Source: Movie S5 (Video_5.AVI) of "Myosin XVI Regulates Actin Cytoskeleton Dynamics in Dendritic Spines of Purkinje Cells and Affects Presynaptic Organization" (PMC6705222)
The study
The authors culture dissociated cerebellar cells from mouse embryos and image live Purkinje cells at 14-15 days in vitro. They ask how myosin XVI, the WAVE regulatory complex (an activator of Arp2/3), Arp2/3 and formins each bear on the actin cytoskeleton of dendritic spines.

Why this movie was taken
It is the control for an experiment expressing WAVE1 without its VCA domain, a dominant-negative form. This wild-type cell carries FusionRed alone plus GFP-tagged beta-actin, both from a Purkinje-cell-specific promoter. Only GFP-actin is shown, in greyscale, in a single panel of dendritic spines; brighter means more GFP-actin. Spinning disk confocal, 100x objective, 37°C, 1 frame per second, 150 frames. The printed clock (min:sec) runs from 00:00 to 02:29. Scale bar 2 µm. For shape measurements the authors used spines that were not photobleached.

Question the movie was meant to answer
What are the shape, size and GFP-actin signal of control Purkinje cell spines, and do they change over about 2.5 minutes?

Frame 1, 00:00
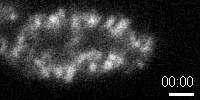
A Purkinje cell concentrates filamentous actin in its dendritic spines, the small protrusions that in the cerebellum receive mostly parallel-fibre synapses, and leaves much less in the shaft. GFP-actin shows that distribution here: bright clumps, mostly about 0.5 to 1 µm across, line both flanks and the rounded end of what is probably a terminal dendrite segment, around a dimmer interior. A companion movie with a volume marker shows the same arrangement, actin-rich spines around a shaft that is full of cytoplasm but poor in actin. The reporter counts both monomers and filaments, so brightness means local actin amount, not polymerisation as such.

From other work, spine heads hold a branched network nucleated by Arp2/3, which the WAVE complex activates through its VCA domain, while formins elongate unbranched filaments. Much spine actin turns over within about a minute, with a smaller pool that takes about 17 minutes (reviewed in PMC4122166), so a spine can keep its shape while most of its actin is replaced. This cell has its own WAVE1 intact, so the movie sets the baseline against which the VCA-lacking form is judged.

At the start, the spines are already actin-rich but uneven: some heads are compact and bright, while others merge into elongated, curved bands, probably neighbouring spines that are not resolved. A fainter strip crossing the interior may be shaft actin or spines out of focus. One frame cannot show whether these spines are stable.

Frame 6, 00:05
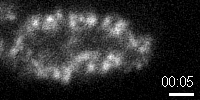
The spines hold their actin steady over these five seconds. Each GFP-actin-rich head seen at the start is still there, with much the same outline and relative brightness, and none appears, disappears or clearly fuses with a neighbour. The small flicker in texture inside the heads is no larger than the difference between successive seconds, so it cannot be read as filaments assembling or disassembling.

In the last second, heads on both flanks and at the tip shift together toward the base of the segment by roughly 0.2 µm. Independently motile spines would not move in step, so this is probably a small jump of the dendrite or stage. The strip crossing the interior keeps its brightness through the jump, so the actin there is as steady as in the heads, and the choice between shaft actin and out-of-focus spines stays open.

Five seconds is short against the known turnover time, so this stability does not yet show whether assembly and disassembly balance.

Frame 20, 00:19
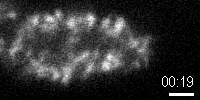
The spines keep their places and their actin-rich heads while the outlines of a few heads change by a few tenths of a micrometre, which suggests local actin remodelling within stable spines. On one flank, the two heads nearest the tip share an actin-rich base and are parted by an outer notch, which deepens slightly from about 00:14 to 00:17 and stays so at 00:19. On the opposite flank, a small compact head stretches into an oblique streak over the same seconds, while the larger head beside it stays bright.

These changes differ from head to head, so sideways drift alone cannot produce them. Filament growth at one edge with disassembly at another is probable, but a slight tilt or focus change could also expose different parts of overlapping spines, and total GFP-actin shows no clear trend.

The interior strip stays a diffuse patch and brightens slightly, by several percent from about 00:12. That could be shaft actin increasing or out-of-focus spines coming nearer the focal plane, so it does not settle what the strip is.

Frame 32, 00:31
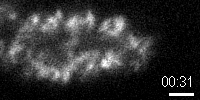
The spines keep remodelling their actin in place: none is lost or added over these 12 seconds, but several heads redistribute GFP-actin. In the pair nearest the tip, the notch narrows at its outer end from about 00:25, and by 00:27 to 00:31 the actin forms a near-ring around a dim centre. The deepened notch was therefore not a lasting separation. At nearly 2 µm across, the ring is large for one spine head, so it is more likely two or more touching spines whose edges moved together.

On the same flank, a rounded head and the small bump beside it align into one oblique band. Opposite, the streaked head shortens back to a compact spot, while its larger neighbour concentrates its signal in one lobe.

These reversible, unsynchronised changes suit local filament assembly and disassembly, probably with little net gain or loss, though spines tilting through the focal plane could contribute.

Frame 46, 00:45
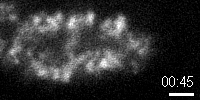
The spines keep their positions and actin-rich heads for another 14 seconds, while actin within some heads becomes more unevenly shared. In the near-ring close to the tip, GFP-actin gradually gathers in the tipward arm, a bright oblique bar by 00:43 to 00:45, while its partner dims slightly. The ring itself persists: the outer link formed since 00:25 holds, the dim centre is still there, and the base stays joined. The unequal change of the two arms fits touching spines better than one large head.

On the opposite flank, the small spot broadens into a rounder head from about 00:38. Its larger neighbour keeps its bright lobe, but the rest of that head becomes more diffuse. These slow, opposite changes probably reflect shifting local balances of filament assembly and disassembly, although tilt or slight defocus could redistribute signal too.

No spine clearly appears or is lost. The observation now approaches the known turnover time, so the lasting heads are consistent with continuous replacement of their filaments, but without bleaching or photoactivation the movie cannot measure that exchange.

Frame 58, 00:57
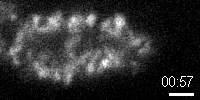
The spines again keep their places and their actin, and the main change is that heads become more distinct from their neighbours. In the pair nearest the tip, the actin-rich arm shortens from an oblique bar to a compact, rounder head by about 00:53; it stays linked to the dimmer partner at the base and, more weakly, across the outer side. Further back on that flank, the faint bridge between two heads thins gradually, leaving one broad and one compact head by 00:57. The gradual rounding probably reflects local filament rearrangement within persistent heads.

At the dendrite's end, diffuse actin resolves gradually from about 00:51 into one compact head and a curved outer patch. The other heads become only slightly sharper over the same seconds. A small focus shift would explain the part they share, but the much larger change at the end probably also includes local rearrangement or tilt of those spines.

No spine is clearly gained or lost over nearly a minute, so this control combines lasting spines with small, local shape changes.

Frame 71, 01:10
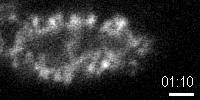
The spines still keep their places and their actin-rich heads, and the pair nearest the tip closes up again into an oval like that of about 40 seconds ago. Its actin spreads from the compact bright head toward the dimmer partner from about 01:01, the outer notch, which had never fully opened, fills a little more, and by 01:08 to 01:10 the two share one outline with a patchy, dimmer centre. The change is modest and suggests that actin shifts back and forth at the edges of touching spines, probably through local assembly and disassembly, although tilt could close the notch too.

The two heads further back on that flank move the other way: the bridge between them keeps thinning, and they are most distinct at about 01:08. The heads at the dendrite's end blur somewhat by about 01:04 and are distinct again by 01:08. The whole field loses and regains a little sharpness in step, which supports a focus fluctuation there.

The bright lobe on the opposite flank persists throughout, now longer than the typical turnover time. That is expected if lost filaments are replaced there, though long-lived filaments could contribute.

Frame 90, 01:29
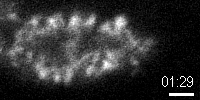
The outer notch of the touching pair nearest the tip reopens while the spines keep their places, so the closed outline seen since about 00:31 was a passing state. Actin thins between the two heads from about 01:16, and by 01:20 a notch almost as deep as at the start divides a compact head, now at its brightest so far, from its dimmer partner; the bases stay joined. Several neighbours on that flank are no sharper at 01:20, so focus alone is an unlikely cause. This closing and reopening probably reflects filament assembly and disassembly at the heads' edges, although small movements of whole spines could contribute.

On the opposite flank, the small head beside the bright lobe stretches into an oblique streak again, and the gap between them is clear by 01:26. The lobe persists but broadens. Further back on this opposite flank, two joined heads part from about 01:16. At the dendrite's end, diffuse actin narrows into an oblique projection by about 01:20 that reaches about 0.2 µm further out, suggesting a spine changing shape or tilting. No spine is clearly gained or lost.

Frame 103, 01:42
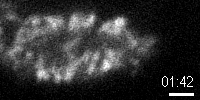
The spines keep their places while actin rejoins several neighbouring heads. In the pair nearest the tip, GFP-actin fills the notch gradually from about 01:31, and by 01:40 to 01:42 the dim centre has gone too and the two form one wedge, brightest at its outer tipward corner. This is the second time the notch has filled, so the contact between these heads probably fluctuates rather than progressing to fusion. The next two heads back on the same flank, distinct since about 00:57, also broaden and become linked by 01:42.

On the opposite flank, the bright lobe stays compact and the gap beside it lengthens inward, while the neighbouring streak extends toward the dendrite's interior. Since this gap clears as others fill, uniform defocus is an unlikely cause; local filament assembly and disassembly is probable, though tilt remains possible.

The oblique projection at the dendrite's end loses its clear edges from about 01:38 but still reaches as far out, so the spine tip probably stays extended while its actin spreads or leaves focus. No spine is clearly gained or lost.

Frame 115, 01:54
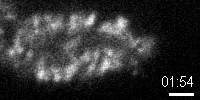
The spines keep their places while actin is again redistributed within and between touching heads. In the pair nearest the tip, the wedge starts to divide: a shallow outer notch returns by about 01:50 to 01:54, leaving a rounder dim partner still broadly joined to the bright head. In the next pair back, GFP-actin becomes concentrated in the tipward head from about 01:48, while its neighbour looks more diffuse. Local filament assembly and disassembly probably underlies both changes, with contact continuing to fluctuate.

On the opposite flank, the bright lobe lengthens into an oblique streak by 01:52 to 01:54, and heads further back form roughly parallel bands. Because neighbours elongate in the same direction, a shared tilt or focus shift exposing more of each spine's length is as plausible as actin remodelling.

At the dendrite's end, the diffuse actin gathers into a rounder patch, so its loss of shape after 01:38 was not spine loss. No spine is clearly gained or lost.

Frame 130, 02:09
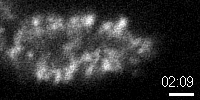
The spines keep their places while actin in several heads is redistributed. In the pair nearest the tip, the outer notch deepens a little from about 01:59 and the shared base thins by 02:05. The bright head lengthens into an oblique bar by 02:02 and largely keeps that form, while its dimmer partner becomes more compact; the two stay joined at the base. The division begun at 01:54 has therefore advanced, probably through filament loss between the heads and rearrangement within them, though slight tilt could add to it.

On the opposite flank, the bright lobe loses its outward tail by about 02:05 and turns from oblique to upright, without clearly shortening; it also dims by a few percent, while diffuse actin remains on its inner and tipward sides. The streak beside it stays uneven, brightest toward its two ends. The lobe's turn could be a tilting spine as well as actin moving within it. On the other flank, the tipward head of the next pair back becomes brighter and more compact by 02:04 as its neighbour fades, so uniform defocus cannot explain everything.

No actin-rich head is clearly gained or lost.

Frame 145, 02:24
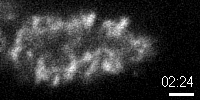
The spines keep their places over these 15 seconds while actin again links neighbouring heads. In the pair nearest the tip, GFP-actin refills the shared base gradually, most clearly from about 02:19, giving a V by 02:24. The outer notch persists, so the bases join more strongly without fusion of the heads. Further back, the diffuse neighbour of the bright head blends with the next heads into a nearly continuous band.

On the opposite flank, the bright lobe loses its lead over the diffuse actin around it, and the two form a rounder, more evenly filled head by 02:22 to 02:24. The streak beside it also becomes more even along its length. Further back, one head narrows to a small outer spot. At the dendrite's end, actin spreads into a curved patch.

Local filament turnover probably contributes to these changes. They differ from head to head while total GFP-actin stays level, so neither bleaching nor uniform defocus explains them, though small focus changes or tilts may add. With no spine clearly gained or lost, this control combines lasting actin-rich spines with fluctuating outlines over nearly 2.5 minutes.

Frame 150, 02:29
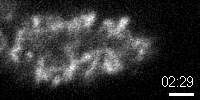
The spines end the recording in place, with actin-rich heads and little change over these last five seconds. On the flank opposite the pair nearest the tip, GFP-actin in the large rounded head spreads out: the bright spot inside it loses prominence from about 02:25, while the head keeps its outline. The neighbouring streak stays continuous. The pair nearest the tip keeps its V: the notch between the arms deepens by 02:28 to 02:29 while actin at the very base holds, so the heads are still joined there. Slight focus shifts could contribute to either change.

Over the whole 2.5 minutes, this control cell shows lasting spines whose outlines and contacts fluctuate by a few tenths of a micrometre, with no clear gain or loss of spines. Total GFP-actin stays level within about 4%, but its distribution does not: the bright head of that pair peaks near 01:25 and then dims, the dendrite's end dims by about a tenth and recovers, and the basal part of the opposite flank gains about a sixth. That fits assembly roughly balancing disassembly over the segment, as expected with intact WAVE1, but the movie measures neither filament exchange nor WAVE1's contribution; that needs bleaching data and comparison with the VCA-lacking form.

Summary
Purkinje spines concentrate actin in their heads. From other work, Arp2/3, activated by WAVE, nucleates branched filaments there, formins elongate unbranched ones, and turnover, mostly within about a minute (PMC4122166), lets a spine outlast much of its filament network. In this wild-type cell, GFP-actin marks heads along both flanks and the end of what is probably a terminal dendrite segment, and the main heads persist from 00:00 to 02:29.

Their outlines fluctuate. In the pair nearest the tip, the base stays joined throughout, while the outer notch is open at 00:00, closes into a near-ring by 00:31 that lasts past 01:10, reopens by 01:20, fills into a wedge by 01:42 and reopens to a V by 02:29. On the opposite flank, actin in a large head concentrates in one lobe at 00:31 and 01:10, lengthens at 01:54, and spreads through a rounded head by 02:29. Local assembly and disassembly probably drive these changes, although tilt, small movements and focus shifts contribute to an unknown degree. Roughly balanced turnover would explain the persistence. This movie does not measure turnover, but in the study's bleaching example (Movie S4) three bleached spines regain half of the lost GFP-actin in about 40 s and nearly all of it by 2.5 minutes.

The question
The movie answers this partly. Control spines have rounded, elongated or irregular actin-rich heads, mostly about 0.5 to 1 µm across; larger bodies, up to nearly 2 µm, are probably touching spines. The main heads last, and total GFP-actin stays level within about 4%, so bleaching is slight. Single regions do change: the end of the dendrite dims by about a tenth by 01:15 and recovers, and the basal part of the opposite flank gains about a sixth. Frames 00:31, 01:20, 01:42 and 02:29 show that outlines change by a few tenths of a micrometre, mostly reversibly. Overlapping heads prevent reliable individual sizes, and without a volume marker focus cannot be separated from actin amount. In the matching movie of the VCA-lacking form (Movie S6), actin bodies look longer and thin protrusions extend beyond them, which this control lacks; one cell of each kind cannot establish the effect.

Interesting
First, the outer contact of the pair nearest the tip closes and reopens twice (closed 00:31 to 01:10, open 01:20, closed 01:42, open 02:29) while the base stays joined. This could mean that actin at the heads' edges fluctuates without the spines fusing. I am fairly confident of the pattern but not of the cause. Volumetric super-resolution imaging with a membrane marker, with and without acute Arp2/3 or formin inhibition, would test it.

Second, actin in the large head opposite shifts from one bright lobe (01:10) to a broad distribution (02:29), while the total in that head changes little, which favours redistribution over simple loss. The lobe could be a temporary assembly site or a second overlapping spine. Confidence is good for the shift and low for either explanation. Photoactivated actin, with a volume marker and a postsynaptic density marker, could separate them.

Third, two dim spots change slowly in opposite ways. A small spot inside the basal end of the segment is present from the start and brightens steadily by about 30%, so it is not a new spine. Actin just behind the tip on the opposite flank dims by 00:35, recovers near 01:20 and dims again. These could be changes in spine actin or movement through focus, so confidence in a cause is low. Longer z-stacks with a membrane marker would decide.

